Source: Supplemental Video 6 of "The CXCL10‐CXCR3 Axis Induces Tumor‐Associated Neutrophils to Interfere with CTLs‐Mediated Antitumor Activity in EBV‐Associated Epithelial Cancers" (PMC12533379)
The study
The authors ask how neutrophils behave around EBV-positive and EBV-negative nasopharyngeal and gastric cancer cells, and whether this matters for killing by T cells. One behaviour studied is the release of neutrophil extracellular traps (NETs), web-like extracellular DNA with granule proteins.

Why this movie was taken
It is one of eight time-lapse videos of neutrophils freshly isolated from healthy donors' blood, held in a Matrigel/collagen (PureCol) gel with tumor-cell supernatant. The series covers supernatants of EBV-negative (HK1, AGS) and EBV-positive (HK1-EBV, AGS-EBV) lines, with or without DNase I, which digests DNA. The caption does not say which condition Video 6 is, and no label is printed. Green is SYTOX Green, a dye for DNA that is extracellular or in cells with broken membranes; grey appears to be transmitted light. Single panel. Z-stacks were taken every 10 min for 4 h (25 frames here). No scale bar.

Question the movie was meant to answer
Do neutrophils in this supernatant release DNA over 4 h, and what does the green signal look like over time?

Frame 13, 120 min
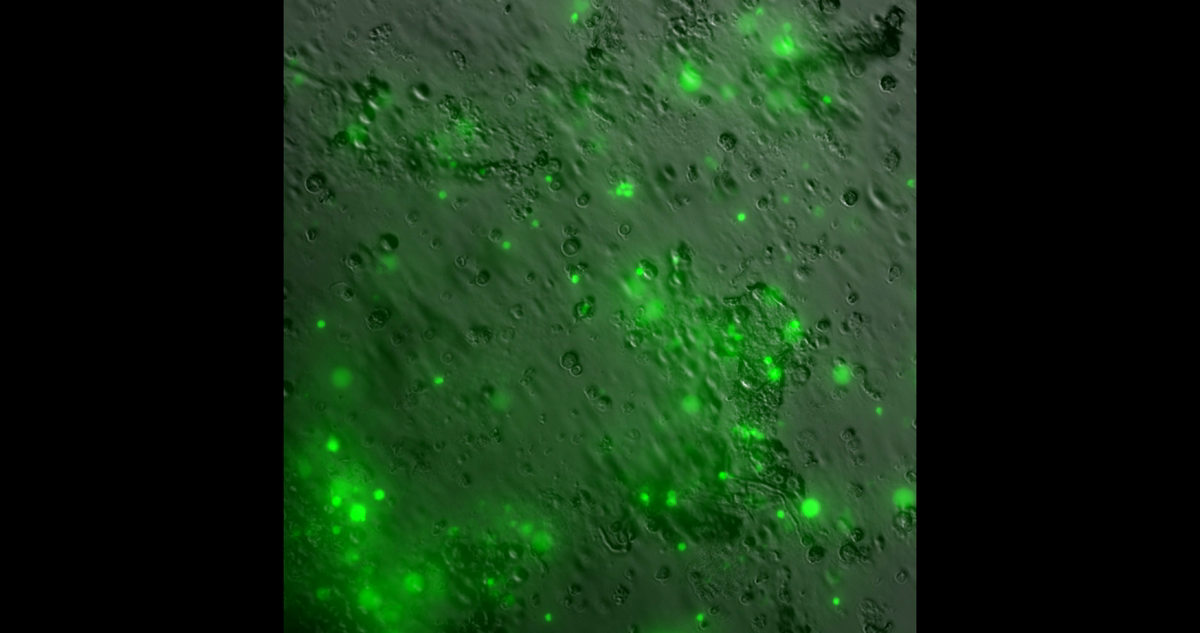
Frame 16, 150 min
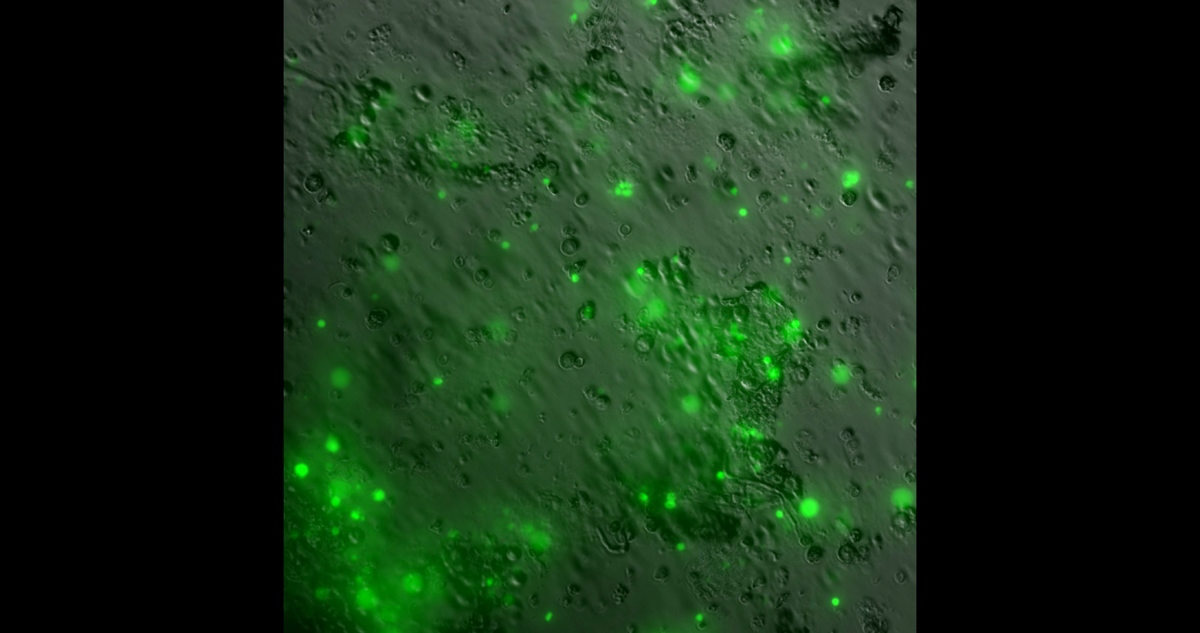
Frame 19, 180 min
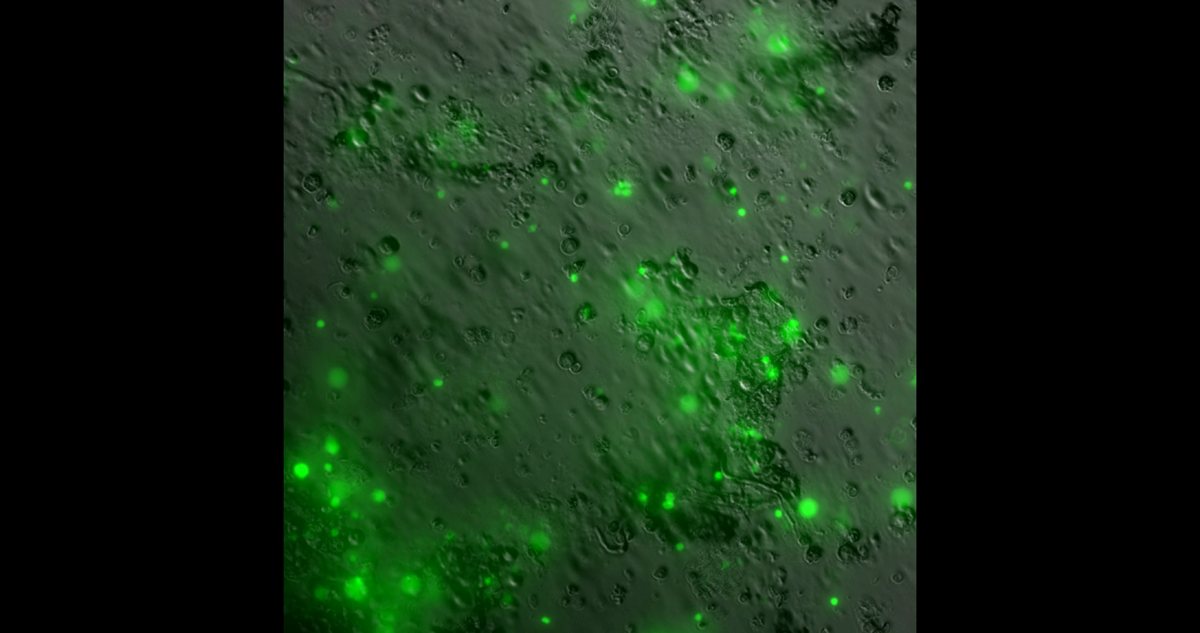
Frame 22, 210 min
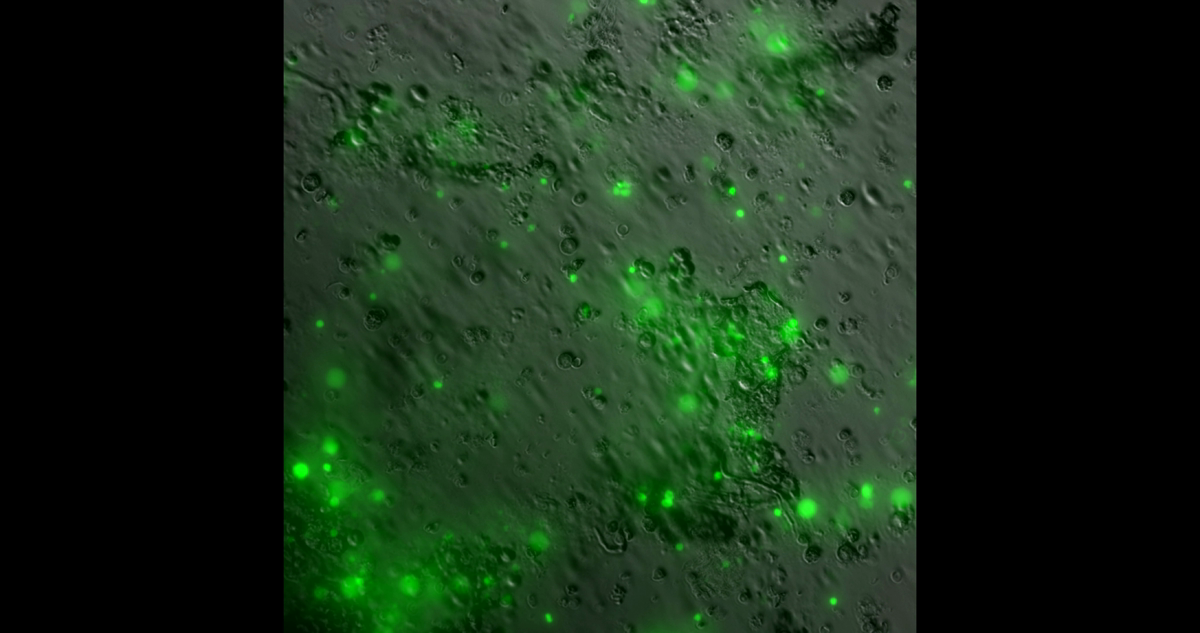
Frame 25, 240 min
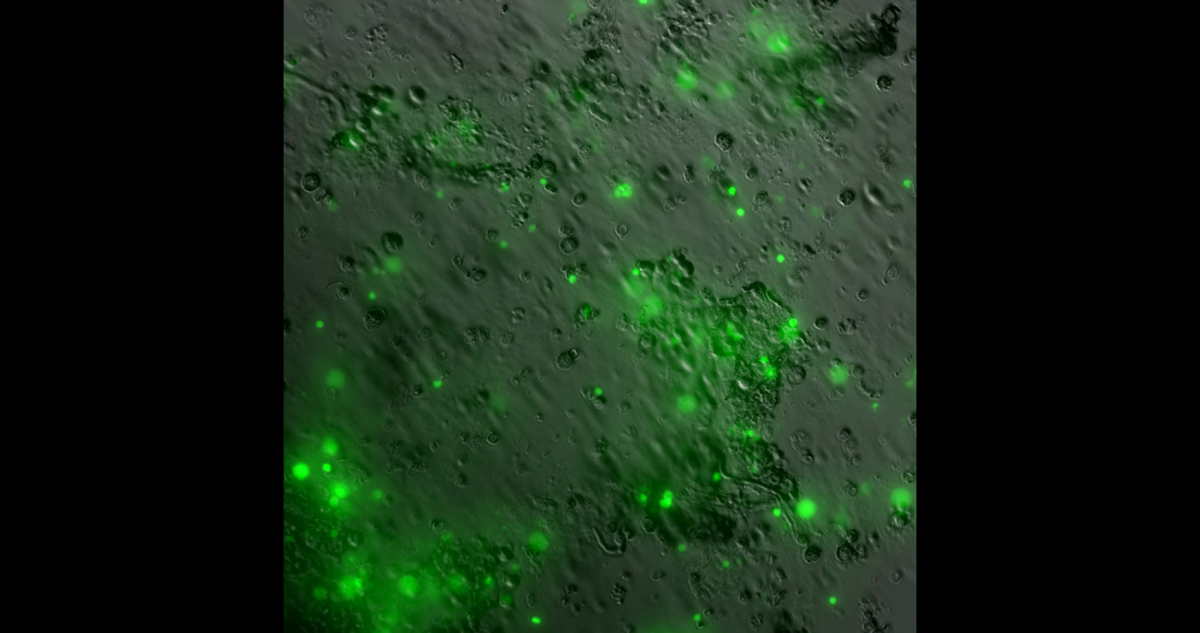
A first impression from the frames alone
Large, brief DNA cloud erupts at a site that was already softly SYTOX-positive. The site shows only a broad soft signal at 210 min. At 220 min it carries an intense, irregular cloud wider than neighbouring nuclei, at 230 min a rounder body, and at 240 min a small bright core. Neighbouring discs hold, so a general bleaching or focus change is unlikely. It is the most NET-like event in the movie. It is odd because soft signal occupied the site from the start, so either an intact neighbour ruptured there or a long-permeable body released loosened chromatin hours later. Rupture followed by loss of the outer, loosened DNA is inference. Saturation and glare could exaggerate the width.

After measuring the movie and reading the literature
A brief neutrophil DNA burst, not unique
Near the end of a four-hour movie, a spot in a crowd of neutrophils suddenly lights up with DNA dye and loses two thirds of the light in 20 minutes, probably a second cell breaking open beside an already dead one, as many cells do in two sister movies.

Neutrophils with broken membranes take up SYTOX Green; those that expel chromatin can make a cloud wider than a nucleus. The first reader saw such a cloud flare at 220 min over a softly stained body and shrink to a core by 240 min.

The event is real, though single. With drift corrected, the site changed by 2-3 grey levels before the burst, gained about 74,000 units of green in one interval, and kept 71% and then 31%. A nearby disc stayed constant, so bleaching or refocusing does not explain it. Its width is unreliable: 346 pixels were clipped and the surround brightened by 18 levels.

Was the source an already permeable cell? The decisive tests, the raw z-stack and a membrane or histone stain, cannot be run, and transmitted light shows no separate cell. Indirect evidence favours a second cell. The added light is two-lobed and centred 10 pixels from the soft body. At 240 min it falls off alike toward and away from that body, whose pattern outside the new core still correlates 0.92 with the pre-burst picture. Against this, the final core lies only about six pixels from the soft centre. The soft disc dates from about 30-40 min, not from the start (by eye).

Nor is the burst special. Across five movies, 85 of 109 large onsets arose at dark sites and 6 on clearly stained ones. This event ranks third by added signal and first by area. Rapid fading is common but not general: 52 of 106 onsets lost more than half in 20 minutes, 34 of 43 in Video 8, 15 of 53 in Video 7, 2 of 4 in Video 6, 1 of 5 in Video 2 and 0 of 1 in Video 5. Stable spots fade alike in Videos 7 and 8, so bleaching does not make the difference. Haze falls in Videos 2, 4, 6 and 8 but not 5 or 7, a hint that even-numbered movies contain DNase I; slow fading in Video 2 does not fit, and no labels are given. Spreading, digestion and other causes of fading are untested.

The paper already says neutrophils explode and extrude NETs in these videos, plotting end-point area. Its Fig. S3, which shows this experiment, could not be opened. Published live imaging describes membrane break and DNA diffusing around the cell. NET release and plain rupture cannot be separated here. I rate this a clear example of a known kind.

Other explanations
1. The long-permeable soft body itself released chromatin hours later (about 15%). For: same site, the final core within about 6 px, pre-burst signal 38 levels; 6 of 109 onsets arise on sites >=40 levels (overlap in depth not separable). Against: off-centre two-lobed increment, soft pattern preserved (0.92), its signal declining steadily before; PMC5529471 saw SYTOX-positive neutrophils that did not release NETs even on prolonged incubation.
2. Ordinary rupture (necrosis) with nuclear filling, widened by clipping and glare, not a NET (about 17%). For: 346 clipped pixels, 18-level halo, no filaments, 12-px core. Against: largest object in the field, two lobes, a downward plume of about 24 levels still 12-20 px from the core at 240 min; a newly positive disc elsewhere (frame 15) stayed bright. No marker to decide.
3. Bright cell moving through depth or into view (about 6%). Against: appears and dims in place, stable neighbours. The z-stack is missing.
4. Display, bleaching, drift or spliced frame (about 2%). Against: local only.

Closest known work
Nearest: PMC5529471 (opened, passages): live SYTOX Green imaging of human neutrophils; permeabilisation, then membrane break and DNA release; expelled DNA 'diffuses around the neutrophil itself'; area separates dead cells from NETs. Same: a local cloud, not filaments. Differs: bacterial stimuli, no gel; no fade time found in passages read. Left as new: only the 10-20 min fade in this gel and supernatant, cause untested.
PMC6138659 (opened, passages): chromatin swelling, membrane rupture, NET release. Same: abrupt release after a lag. Differs: PMA, LPS, ionophore; no fading found.
PMC10285529 (opened, passages): permeabilised cells and NETs as separate stages. Differs: classification software, other stimuli.
PMC9959986 (opened, passages): DNase I degradation of SYTOX-stained chromatin; NETs degraded after 1.5 h. Differs: preformed material.
PMC5423591 (opened, keyword passages): NETosis inducers imaged live; nothing on fading found.
PMC7132277 not openable.

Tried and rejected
- Drift, bleaching, focus: rejected.
- Uniqueness: rejected. By added signal it ranks 3rd of 109 large onsets, behind two in Video 8, but 1st by area (902 px; 611 at most in the 25 brightest).
- Fading as a general rule: rejected. 52 of 106 lose over half in 20 min, 34 of them in Video 8.
- Even-numbered videos as DNase I: not established. Video 2 has 1 of 5 fading, Video 6 only 2 of 4.
- Persistence control: the detector also finds objects that stay bright (36 of 83 in Video 7 keep >80% after 30 min; Video 6 disc at 468,304).
- A check's scan stopped before frame 23 and missed the main event; re-ranked in a check.
- Identifying the bursting cell in transmitted light: failed.
- Fig. S3 image not openable; Videos 1 and 3 not opened (limit of five).

